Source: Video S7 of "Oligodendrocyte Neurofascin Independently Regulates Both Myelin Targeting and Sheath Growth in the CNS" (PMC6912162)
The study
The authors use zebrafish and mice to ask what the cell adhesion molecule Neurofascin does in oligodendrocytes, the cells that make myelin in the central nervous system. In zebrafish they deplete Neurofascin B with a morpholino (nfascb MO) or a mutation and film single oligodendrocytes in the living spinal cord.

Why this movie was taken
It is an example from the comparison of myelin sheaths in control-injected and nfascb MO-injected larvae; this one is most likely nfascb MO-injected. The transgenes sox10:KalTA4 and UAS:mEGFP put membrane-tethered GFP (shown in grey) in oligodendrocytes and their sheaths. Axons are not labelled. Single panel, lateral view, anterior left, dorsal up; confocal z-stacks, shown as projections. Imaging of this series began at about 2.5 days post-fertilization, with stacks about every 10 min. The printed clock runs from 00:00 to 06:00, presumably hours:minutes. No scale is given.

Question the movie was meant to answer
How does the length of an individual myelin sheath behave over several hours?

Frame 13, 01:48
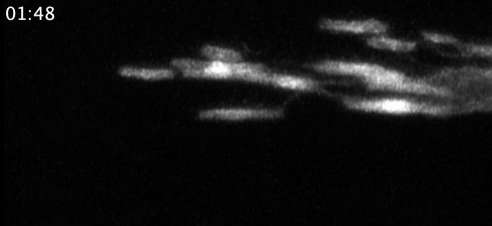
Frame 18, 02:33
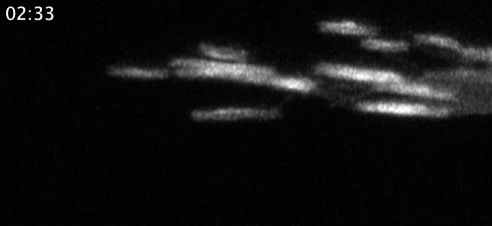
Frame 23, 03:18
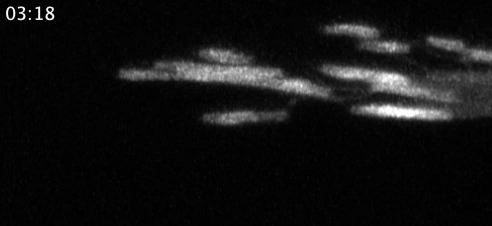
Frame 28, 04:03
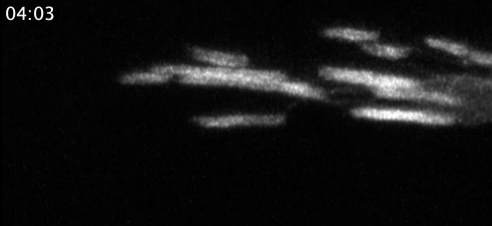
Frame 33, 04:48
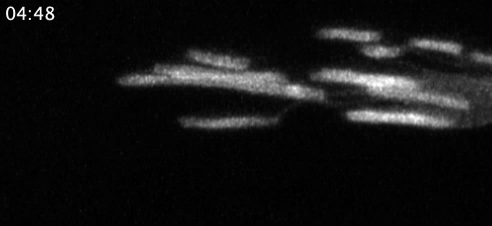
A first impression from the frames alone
Sheath growth comes in two episodes separated by a pause of more than two hours. Seen: across the contact sheets the isolated sheath lengthens by nearly half by about 01:48. It then fluctuates around a nearly flat length until about 04:30 and grows again by roughly a third to 06:00. Its posterior end stays close to the thin process while the anterior end makes most of the late gain. Inference: the edge may switch between an arrested state and an advancing state instead of growing steadily with noise. Possible causes are a barrier on the axon, a membrane supply that arrives in batches, or slow build-up of adhesion or wraps during the pause. If Neurofascin B loss acts here, it could change how long pauses last and not how fast edges advance, and mean length would hide this.

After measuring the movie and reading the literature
A myelin sheath edge waits, then advances
One end of a growing myelin sheath in a living zebrafish stood almost still for two to three hours and then advanced again, and a sheath in a control fish did the same more sharply, so such pauses can occur without loss of Neurofascin.

What could not be tested comes first. There is one suitable sheath per movie, the axon is unlabelled, and a random walk with the measured variability gives an equally flat stretch in 52% of runs. Two discrete growth states, their cause, and any effect of Neurofascin on pause length are therefore not shown.

What is seen is solid. In the main movie the anterior edge of the isolated sheath advances, stays nearly still from about one to four hours, then advances steadily to the end. Whole-sheath growth is about 12, 3 and 20 px/h, so the plateau is a slowdown of length caused by a near stop at one end. Steady growth is rejected for the anterior edge (0 of 60 bootstraps). For length alone, a single late acceleration fits almost as well as two episodes. The pause survives measurement against neighbouring tips, and the tip is not clipped. A small tissue shift near frames 26-33 coincides with the restart and may sharpen it.

A hold followed by fast advance appears in 3 of 4 anterior edges that could be followed: this sheath, the control of Video S6 and a morphant neighbour in Video S8. The control edge creeps for about 4.6 hours while its other end grows, then gains about 30 px in 40 minutes. The wild-type sheath of Video S9 moves smoothly by eye, and three other tips in the main movie show no comparable restart. Pausing thus occurs without Neurofascin depletion, is not universal, and is unlikely to be a Neurofascin effect.

I tested whether membrane accumulates during the wait. In the control, label rises while reference structures dim, though mainly in one early interval. In the main sheath the raw rise is smaller than that of the neighbouring bundle. One of two is not enough, and I drop the idea from the claim.

Fig. 6E/E' of the source paper shows the start and end of this sheath, and the other panels plot average speeds; the text says speed is variable. The nearest paper opened, PMC7523326, reports retractions, stalls and moderate growth from two time points 3 h apart. What remains new is modest: continuous traces in which one end stalls and later restarts. The 2018 calcium papers were not available and may contain similar traces. The result is a real example of known variable growth.

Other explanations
Kinetic rivals:
1. Continuously variable speed without discrete states: about as likely as a switch. For: 52% of random walks give as flat a stretch (8% at process variance 4, 1.5% at 2). Against: sharp control leap, not formally modelled.
2. Steady growth plus scatter (about 5%): 0 of 60 bootstraps for the anterior edge, p=0.03 for length.
3. One late acceleration and no earlier episode (about 15%): nearly as good as two breaks for length (BIC 135 vs 132.5), poor for the anterior edge (150 vs 131).
4. Tissue movement or focus as main cause (about 10%): tissue shifts down about 3 px, a neighbouring edge moves about 8 px left, and jitter falls near the restart, frames 26-33. Against: the pause and restart survive in neighbour-relative traces.

Causal rivals (none tested, axons unlabelled):
5. Barrier on the axon: fits one stuck end; PMC7523326 found barriers not a major driver of subtype differences.
6. Axonal vesicle or calcium signal: compatible.
7. Membrane supply in batches, or loading during the wait: 1 of 2 sheaths gives support. Control label rises from about 180k to 285k while reference structures dim, but mostly in frames 21-32 and not throughout the wait. In the main sheath label rises 68.5k to 83.4k, yet the neighbouring bundle rises more (mean 4.55 to 5.77), so the ratio falls about 4%: against.
8. Neurofascin B loss causes the pause (about 5%): the control edge waits longer.

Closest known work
Nearest: PMC7523326 (opened). Two images 3 h apart on labelled axon subtypes in zebrafish; sheaths on reticulospinal axons combine retractions, stalls and moderate growth; barriers within 6.5 um tested. Same: stalls of nascent sheaths over hours. What is left as new here: continuous traces per end, with the same edge stalling and then restarting.
PMC8445327 (opened): vesicle fusion at heminodes correlates with growth speed of sheaths below 6 um, not above. Same: control at the end. Differs: no pause-restart trace in the passages read.
PMC9508103 (opened): VAMP2/3 exocytosis drives elongation and is enriched at sheath edges in mouse. Differs: end-point lengths.
PMC12148935 (opened): mGluR5, calcium and sheath length over days.
PMC10198724 (opened): repeated ensheathment and loss, not edge speed.
PMC6912162 (source, opened).
PMC10767123 and PMC6805957: seen in search only. The 2018 calcium papers by Krasnow and by Baraban are cited in PMC7523326, were not found by search, and were not read; they could contain such traces.

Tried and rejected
Membrane loading during the pause: looked positive from raw label but fails in the main sheath against its neighbouring bundle; the bundle also contains growing sheaths, so the reference is imperfect. Relative 50% threshold. Low thresholds on the control run into the thin process, so its posterior end used 45% of sheath brightness; those ends stay noisy. A 54-min rhythm in length dips (frames 4, 10, 16, 22; lag-6 autocorrelation 0.49): mostly anterior-tip jitter, four cycles, not pursued. Shared jitter: high-pass anterior edge correlates 0.13 and 0.28 with tips A and V and 0.42 with its own posterior end. S10 mid sheath crossed by processes. The S8 sheath that shrinks was not traced.

